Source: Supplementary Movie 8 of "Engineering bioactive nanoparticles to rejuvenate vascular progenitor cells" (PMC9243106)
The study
The authors work with human endothelial colony-forming cells (ECFCs), vascular progenitors isolated from umbilical cord blood, from normal pregnancies or from pregnancies with gestational diabetes mellitus (GDM-ECFCs). They attach lipid nanoparticles to the cell surface through maleimide-thiol coupling. The particles carry either vehicle (Vh-NPs) or SB-431542, a TGF-β receptor (ALK5) inhibitor (SB-NPs), and the authors test what this does to cell behaviour.

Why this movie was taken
It is one of four time-lapse movies of the 2D Matrigel vasculogenesis assay, covering normal or GDM cells with either particle. This one shows GDM-ECFCs with SB-NPs. It is a single panel: grey is brightfield/phase-type transmitted light; orange-red is a fluorescence overlay, probably the lipid dye Dil built into the nanoparticles, although the movie legend does not say so. The printed clock runs from 0:00 to 10:00, read as hours:minutes after plating. Scale bar 1000 µm.

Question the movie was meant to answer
How do GDM-ECFCs carrying the drug-loaded particles behave and arrange themselves on Matrigel over time, for comparison with the other three conditions?

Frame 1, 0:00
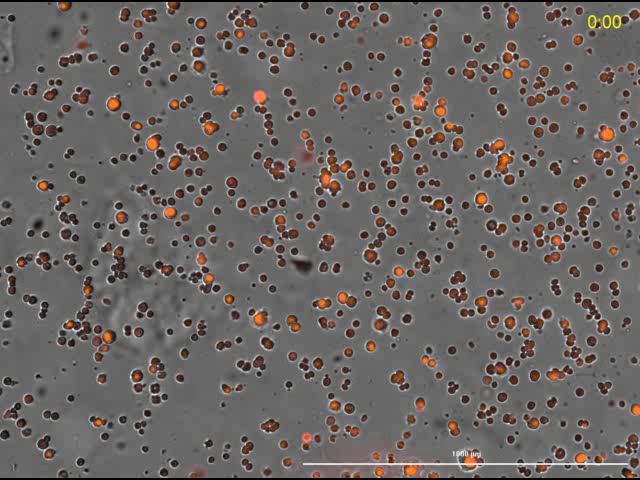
These GDM-ECFCs are endothelial progenitors that have just been placed on Matrigel, a basement-membrane gel rich in laminin and collagen IV. On such gels, endothelial cells normally grip the matrix through integrins, spread, pull on the gel and on each other with actomyosin, and within hours line up into cords enclosing cell-free meshes. Diabetic pregnancy is known from other work to impair this vasculogenic ability. Here each cell should carry particles coupled to its surface thiols that release SB-431542 locally, blocking ALK5 and so the SMAD2/3 signalling that can restrain endothelial assembly. The test is how these cells organise with that pathway dampened; the drug's effect itself can only be judged against the vehicle and normal-cell movies.

At 0:00 the network has not begun. Nearly all cells are round and smooth-edged, without visible protrusions, as expected of detached cells whose cortex is still contracted and whose adhesions are immature. They lie scattered as singles, pairs and small clumps, which probably reflect settling or incomplete dissociation rather than migration. The probable Dil signal sits on cells but varies widely, strongest in some large bodies and clumps, suggesting uneven particle loading; it reports the carrier, not ALK5 inhibition. A few blurred signals probably come from cells or particle aggregates outside the focal plane.

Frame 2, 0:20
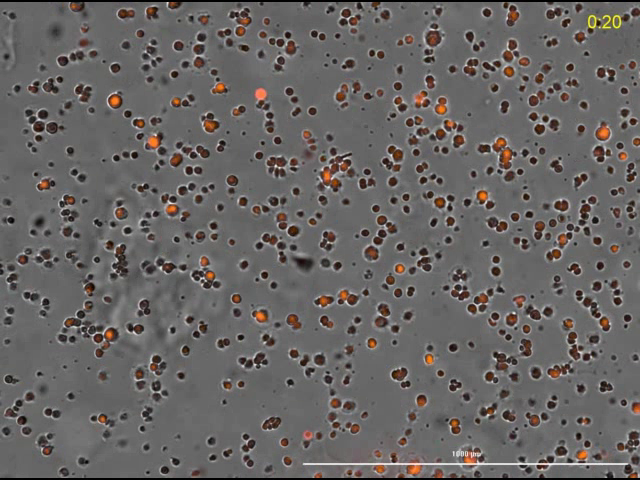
The GDM-ECFCs are starting to engage the matrix, but no network is forming yet. Most cells remain round and close to where they were. A minority have lost their smooth outline and become angular or ragged-edged, as expected if integrins are taking hold of laminin and the cortex is relaxing enough for small protrusions to push out.

Several compact clumps have loosened, so that cells stacked on one another at 0:00 now sit side by side as small rosettes or rows. The likeliest reading is that cells are settling onto the gel and trading loose contact with neighbours for adhesion to the matrix, although passive settling could do much of this without active crawling. A thin, straight dark rod beside one bright clump is ambiguous: it could be an early process, but its stiffness suits a fibre or debris.

The Dil-type signal stays with the cells and looks somewhat weaker in many, which focus or bleaching could explain, so it says nothing about drug release.

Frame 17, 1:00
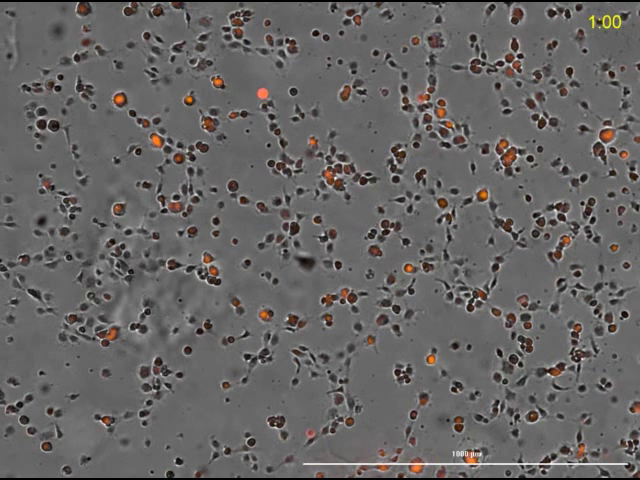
The GDM-ECFCs have switched from attaching to polarising and making contact, the first real step of network assembly. At 0:40 many cells had only flattened and roughened at the edge. By 1:00 many are spindle-shaped or stellate with thin processes, and some tips reach neighbours to form short chains and open arcs. Positions have shifted only modestly, so cells are bridging gaps mainly by elongating. Underneath, integrin adhesion is probably driving Rac/Cdc42-dependent actin protrusion, while tension transmitted through the gel may guide cells toward each other; neither is visible here.

One compact rosette flattened by 0:40 and then became a group of elongated cells, so active spreading now adds to the settling noted earlier. The stiff rod has disappeared, making a stable process unlikely.

The brightly Dil-positive area has shrunk to about a third of its starting size. Spreading thins the signal in flattened cells, but the fall began while most cells were still round, so dye loss, bleaching or display must contribute; it cannot be read as drug release. Spreading is also uneven: many cells remain round, including most of the brightest bodies, which could be heavily loaded, poorly viable or clumped.

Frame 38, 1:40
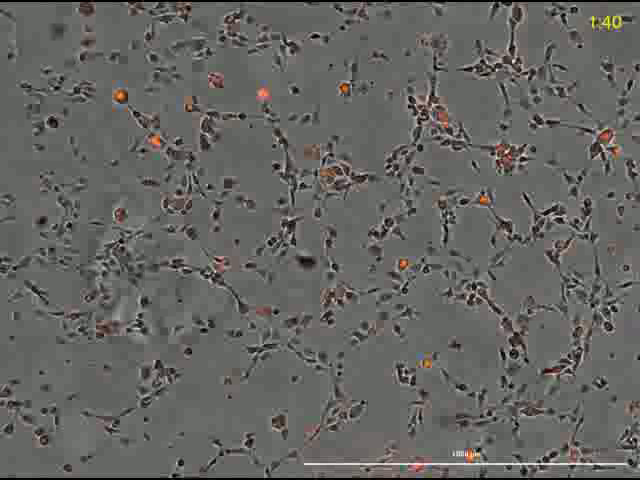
The GDM-ECFCs are moving from isolated contacts to early cords. Many cells that were round at 1:00 have elongated and lined up with their neighbours. In one area, a broken row of rounded cells became a nearly continuous strand by 1:40, helping to outline a cell-free space that is still only partly enclosed. Much of this linking began by 1:20, and the strands then tightened with only short cell displacements, so elongation and local pulling explain it better than long-range migration. Actomyosin traction is probably aligning cells through the gel, while VE-cadherin may be stabilising their contacts; neither is shown.

Some strongly Dil-positive clumps now act as nodes, with spindle-shaped cells and strands radiating from them, so visible particle loading does not by itself exclude cells from assembly. A few bright cells stay round. The Dil-bright area shrinks by about another quarter by 1:20, as expected if spreading thins the label, though bleaching is possible; the later part of the fall is unreliable because compression disrupts the overlay at 1:40. The network remains patchy, with many short, unconnected chains.

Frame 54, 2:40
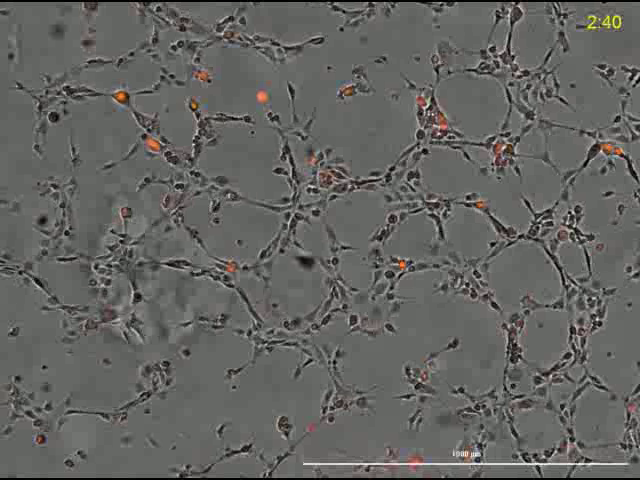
The GDM-ECFCs are now joining their separate cords into a connected network, and the first closed meshes appear. In the centre and on the right, open arcs at 1:40 became polygonal loops, mostly between 2:00 and 2:20; by 2:40 their walls are smoother and straighter, and the spaces inside hold fewer loose cells. Cells have elongated end to end and been drawn into the walls, so local recruitment now adds to the bridging noted earlier. Continued actomyosin traction, with gel fibres aligned along lines of tension, would explain this straightening, but neither is visible.

Several Dil-positive cells sit within cords or at branch points, and one pair has lengthened along its strand, strengthening the case that particle-bearing cells take part. One bright round body stays in place and shows only a faint blurred outline instead of a dark cell body, so it probably lies outside the network plane and may be a particle aggregate or an unattached cell. Assembly is uneven: the sparser lower left keeps short, isolated chains, probably because too few neighbours are within reach. These are cell cords; lumens cannot be judged.

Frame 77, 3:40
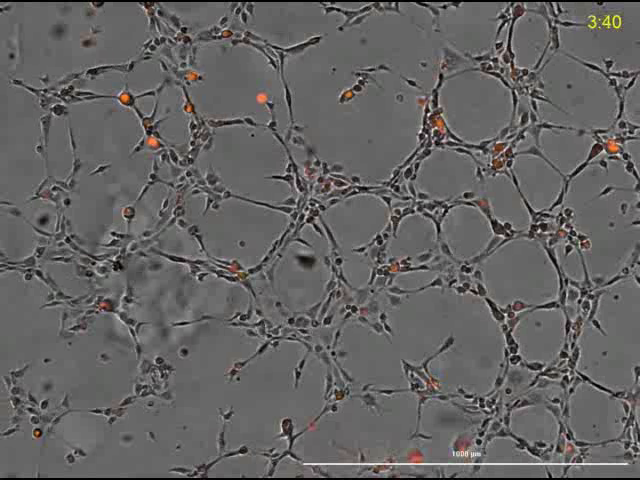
The GDM-ECFCs are closing gaps and tightening cords, so the central and right-hand meshes now form a more continuous network. By 3:00 a slender cell extending from the central cord is bridging toward the upper strand, and by 3:40 this link and a neighbouring strand help wall off large cell-free spaces. A stellate group isolated at 2:40 has joined cords on both sides. Walls of several smaller meshes have become rounder and cleaner, as expected if actomyosin tension is balancing around each loop, though tension is not measured.

Remodelling also breaks contacts: one spindle cell beside a Dil-positive cell is separate by 3:00 and stays alone. The Dil-positive pair that had lengthened along its strand has compacted into a rounder node, so that elongation was transient; cortical contraction or cell stacking could explain it. Other particle-bearing cells remain at junctions. The sparse lower left remains poorly connected, consistent with local cell density limiting assembly.

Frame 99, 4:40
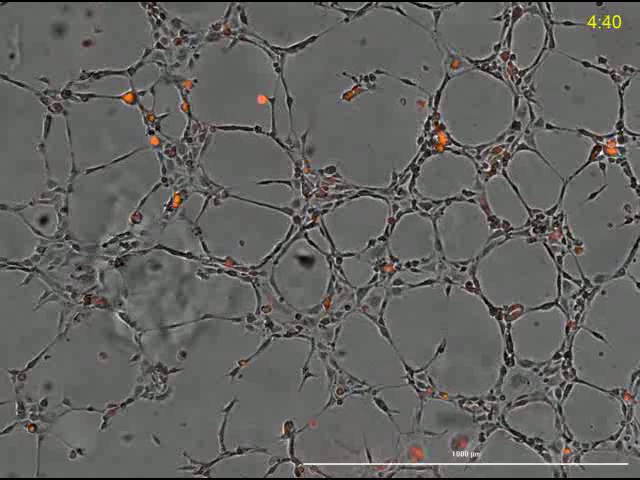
The GDM-ECFCs are now mainly linking the network's outlying pieces, while most meshes already closed on the right hold their shape, which suggests tension there is near balance. Below the centre, cells extend into a cord that reaches the stellate group by 4:40, walling off another large space. On the left, a previously separate spindle cell has lengthened into a strand toward a Dil-positive node, and thin bridges extend the upper cords. Even the sparse lower left has gained a link upward, so low density there delayed assembly rather than preventing it. Actin-driven protrusion probably makes first contact, followed by actomyosin tightening.

Nodes are also remodelling: a compact Dil-positive cluster on the right has loosened and dimmed, probably as cells rearrange, although focus could contribute. Another strong signal appears on a left-hand cord by 4:20; arrival, rounding or settling could explain it, so it is not evidence of new loading.

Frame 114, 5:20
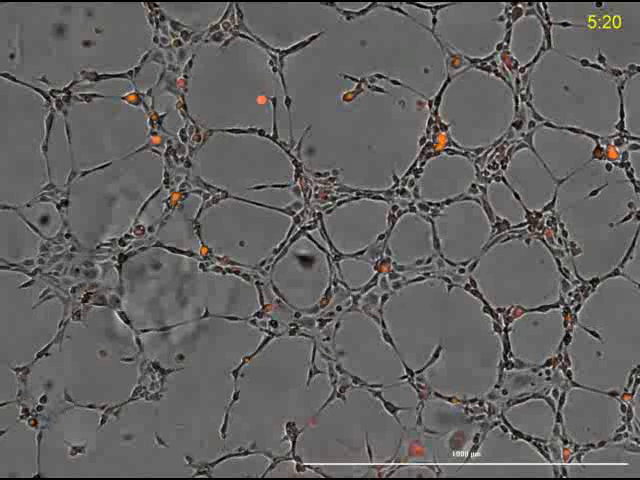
The GDM-ECFCs have moved from mainly adding links to exchanging them: most closed meshes on the right keep their shape while weaker strands fail or change partners. Below the centre, the spindle cells that formed an upright arm of the lowest cord now belong to the chain hanging from the central network, leaving that cord without its arm. The thin bridge extending the upper cord has parted, leaving a blunt strand, and a link in the sparse lower left also appears lost, so some connections noted earlier were temporary. Tension probably pulls apart contacts spanning only one or two cells, while multicellular cords share the load.

Nodes are tightening too. A right-hand junction has become a dense cluster, and by 5:00 an elongated cell beside a strongly Dil-positive node has rounded up, leaving a thin process; actomyosin contraction would explain both. A new Dil-type spot on a left-hand cord could be cell movement or focus.

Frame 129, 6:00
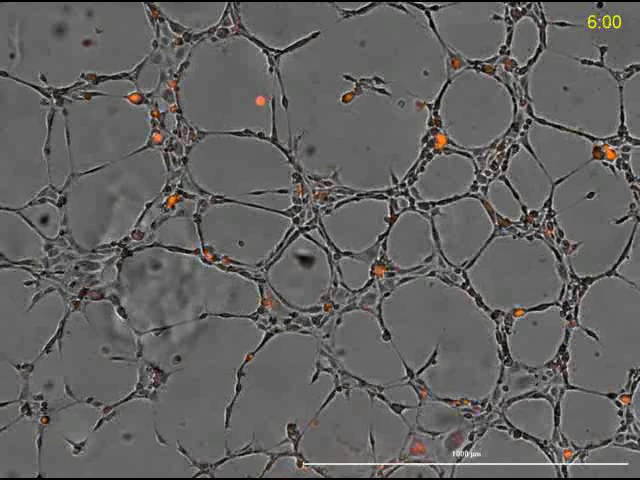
The GDM-ECFCs are holding their main meshes while weak links at the margins keep being lost. The clearest loss is in the upper middle: a thin strand still joins the small Dil-positive group to the right-hand network at 5:20, but by 5:40 it has snapped, its cell has sprung back to the group and only a straight stub remains on the network side. Adhesion failure followed by actomyosin recoil would explain this. On the left, the slender link to a strongly Dil-positive node is continuous at 5:40 and parted by 6:00. Below the centre, a cell in one connecting strand bunches up by 5:40, leaving a fine thread beneath it, so the load may now rest on a single process. An isolated spindle cell on the right has rounded up, as expected when anchorage or tension is lost.

Other cells still explore: in the sparse lower left, a cell and the end of the lowest cord have extended toward the gap between them without clearly joining, and a small pair has a clear link to the Dil-positive cell again. The dense right-hand junction noted at 5:20 has loosened, so its tightening was temporary. A Dil-positive cell at a left-hand node has flattened into its cord; its dimming could reflect spreading or focus.

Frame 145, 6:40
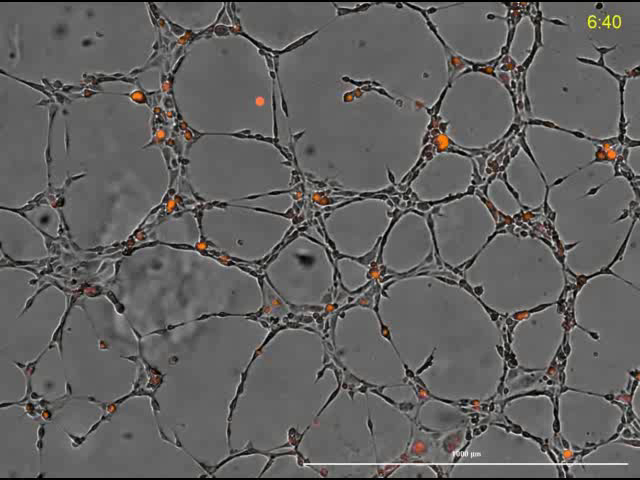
The GDM-ECFCs are still trading connections, but now several gaps close again. The lower-left search noted at 6:00 has succeeded: the downward cell and the end of the lowest cord now form a continuous strand. Below the centre, a cell on the lowest cord reaches up by 6:20 and meets the hanging chain by 6:40, enclosing a large space. The blunt upper cord regains its thin bridge to the strand above by 6:40. Left of the central junction, a free-ended spindle cell lengthens across its gap to the neighbouring cord. Protrusion followed by cadherin-based adhesion would explain these joins, though neither is labelled.

Long one- or two-cell spans still fail. The stubs left by the broken link to the left-hand Dil-positive node shorten, the thinner of the paired strands farther left loses both ends, and one of the paired upright strands in the upper centre loses its lower attachment.

Detachment has not ended motility. The upper-middle island extends again toward the right-hand network, and the rounded isolated cell has elongated with a fine process toward a neighbouring cord, so both earlier contractions were reversible. The fine thread below the centre holds, and most established meshes persist.

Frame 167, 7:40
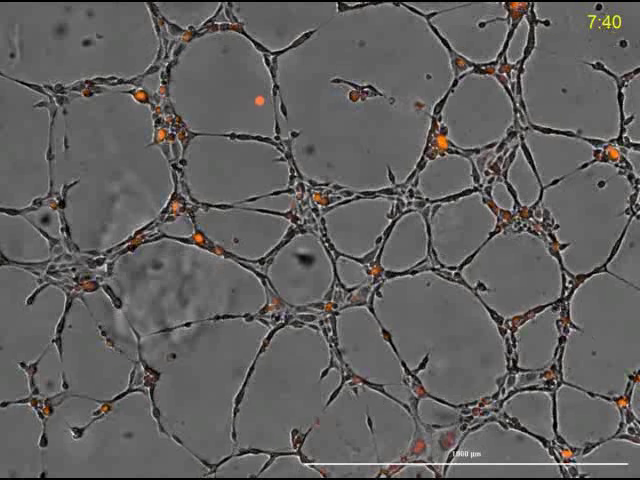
The GDM-ECFCs are now mostly consolidating: neighbouring strands draw together into thicker cords while the main meshes stay intact. On the left, the loose, ladder-like cord narrows, its Dil-positive cells gather into a tight knot, and the paired strands leading to the left-hand plexus coalesce into a denser cord. The right-hand Dil-positive node also compacts, so its stronger signal can come from crowded cells rather than more particles. The fine thread below the centre has thickened into a strand as cells spread along it. Sustained actomyosin pull plus adhesion along shared sides would explain this zipping; neither is labelled.

Other weak spans fail, all by 7:40. The chain hanging from the central network has drawn its end cell up from the lowest cord, leaving at most a faint thread; the upper cord's new bridge has parted; and the span to the right-hand Dil-positive node shows two separated tips. The upper-middle island has withdrawn its arm toward the right-hand network. The isolated right-hand cell, still reaching toward a cord at 7:00, is now a smooth sphere; lost anchorage or entry into mitosis would look alike here.

Recruitment continues in the sparse lower left, where a formerly isolated Dil-positive cell has joined a slender chain between the plexus and the lower cell cluster.

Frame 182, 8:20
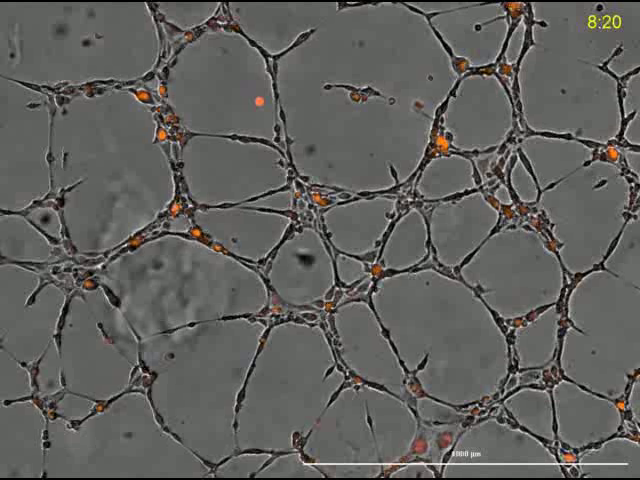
The GDM-ECFCs are keeping their main meshes and repairing weak spans, so the network is stable overall but still active at its edges. The span to the right-hand Dil-positive node, parted at 7:40, is rejoined by 8:00 as cells on both sides extend. In the upper centre, the strand that had lost its lower attachment is anchored again by 8:00 and lies against its partner. Below the centre, a fine strand again joins the hanging chain to the lowest cord. Renewed actin protrusion, probably guided by short gaps and residual matrix tension, would explain these repairs.

The isolated right-hand cell probably divides. The single sphere at 7:40 is two equal, touching round bodies at 8:00, with no other free cell nearby, and an elongated body at 8:20. Rounding, pairing and respreading fit mitosis, although nuclei are not labelled and two cells cannot be told apart at 8:20.

Consolidation now favours alignment over bunching: the left-hand knot begins to loosen into a narrower file, and the crowded right-hand junction draws out along its cord. In the sparse lower left, cells close a small loop around a Dil-positive cell, while the newly recruited chain's link to the plexus thins to a barely traceable thread. The upper-middle island stays unconnected.

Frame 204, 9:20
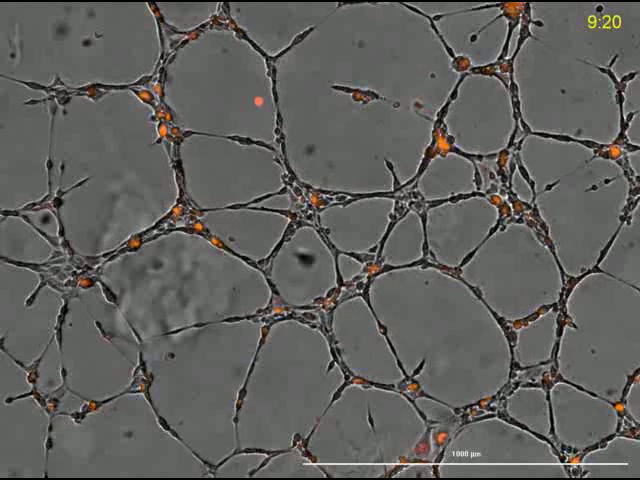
The GDM-ECFCs keep the network stable overall: most central and right-hand meshes persist, while cells reinforce some links and let others thin. By 9:00 the blunt upper cord has extended across its gap and met the strand above, restoring a bridge that has repeatedly formed and parted. Below the centre, the repaired fine strand persists and looks sturdier. Renewed actin protrusion and cell recruitment probably explain these gains.

The probable division noted at 8:20 is now strengthened. The elongated body sends a process to the nearby cord by 8:40, resolves into two cells end to end by 9:00, and separates into two similar-sized bodies by 9:20. One is tethered to the cord by that process; the other stays alone. Network cells can therefore probably still proliferate and may supply new members.

Consolidation continues around the left-hand Dil-positive file, where the paired strands beneath it close into a narrower cord, consistent with actomyosin pull and adhesion between neighbours. At the right-hand junction, Dil-positive cells stay grouped at one end while the limb below them keeps narrowing.

The span toward the right-hand Dil-positive node is now barely traceable, so its repair was weak. Near the lower edge, a lone spindle shortens, probably by withdrawing its processes. The upper-middle island remains unconnected.

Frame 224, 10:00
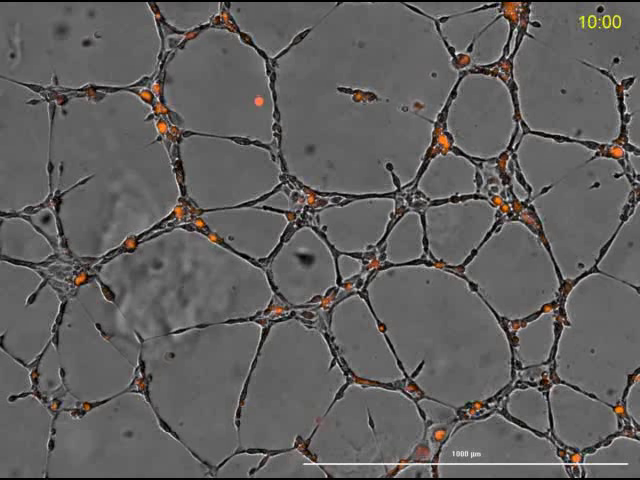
The GDM-ECFCs end the recording with a largely stable network: central and right-hand meshes persist while cells redistribute along their walls. In the short right-hand cord, one Dil-positive cell reaches the far end by 9:40 while a Dil-positive pair stays at the other, leaving an unbroken middle. Crawling along neighbours, or actomyosin pull, could explain this without loss of adhesion. In the upper right, a cell on a long tether moves to the neighbouring node and appears to touch it by 10:00, so joining has not stopped.

Weak links and unpartnered cells still retract. The long thin link from the left-hand plexus toward the lower left has parted by 9:40, while a finer thread to a Dil-positive cell beside it holds. Above the central-right junction, the body of a side-branch cell rounds up on a thin stalk by 9:40, and the upper-middle island shortens. The two right-hand cells that probably arose by division stay apart, one held to its cord by a process and the other rounded alone. The weak span to the right-hand Dil-positive node remains a fine thread.

Thus GDM-ECFCs in this preparation, including particle-bearing cells, can build and maintain an extensive network for ten hours. Crediting SB-431542 requires the vehicle and normal-cell movies; lumens and SMAD2/3 signalling were not shown.

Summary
ECFCs build a network by gripping the matrix, polarising, joining neighbours and pulling their contacts into cords. Integrin adhesion, actin protrusion, actomyosin traction and cadherin contacts probably drive these steps, but none is labelled. At 0:00 the GDM-ECFCs are round and scattered. By 1:00 many are spindle-shaped or stellate, and by 1:40 they form short cords, mainly by elongating across small gaps. The first closed meshes appear between 2:00 and 2:40, and a connected central and right-hand network by 3:40. Outlying pieces keep joining through 4:40, with the sparse lower left lagging. From about 5:20 most central and right-hand meshes persist, while one- or two-cell spans break, retract and often re-form within 20 to 40 minutes; one upper bridge forms three times. From 6:40 to 10:00 neighbouring strands merge into narrower, denser cords, and the area covered by cells falls by about a fifth between 5:20 and 10:00. One isolated cell rounds at 7:40, appears as a pair at 8:00 and is two cells by 9:20, probably a division. The network therefore matures by stabilising multicellular cords while testing and discarding weak links. Lumens cannot be judged.

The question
This movie answers its own part clearly: GDM-ECFCs carrying SB-NPs spread, align and form an extensive network that lasts to 10:00. The frames at 0:00, 1:40, 5:20 and 10:00 show dispersed cells, early cords, connected meshes and the consolidated network. Cells with the probable Dil signal sit in cords and nodes, so carrying particles does not prevent participation. The comparison is answered only partly. In the companion movies all three other conditions also form networks by 5:20, including GDM cells with vehicle particles, so network formation alone cannot be credited to SB-431542; both normal-cell fields keep broader, sheet-like cords. Whether the drug sped up, enlarged or stabilised the network needs replicate fields matched for cell density. Drug release and SMAD2/3 activity are not shown.

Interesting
First, the Dil-bright area falls to about a tenth of its start by 2:00, then roughly doubles between 5:00 and 10:00 as cords thicken. The early fall also occurs with vehicle and in normal cells, so it is not a drug effect; spreading, dye loss, bleaching or display could cause it. The late rise could be loaded cells sorting into nodes, or cells rounding and stacking. Confidence is moderate for the pattern, low for the cause. Tracking cells with a nuclear label and confocal particle counts would separate these.

Second, the upper-middle island repeatedly extends and shortens after its strand snaps by 5:40, while multicellular cords persist. Partner contact may stabilise protrusions by sharing tension. Confidence is high for the behaviour, moderate for the explanation. Traction microscopy, laser cutting of strands and VE-cadherin blockade would test it. The isolated right-hand cell behaves similarly until 7:40, but its later rounding and pairing fit mitosis, so rounding is not always lost anchorage; a nuclear label would settle this.

Third, the sparse lower left connects hours later and stays fragile. Local cell density may set assembly time, although gel thickness or stiffness could differ there. Confidence is moderate. Seeding density gradients on mechanically mapped gels, with vehicle and SB particles, would test this and show whether ALK5 inhibition changes the density needed.

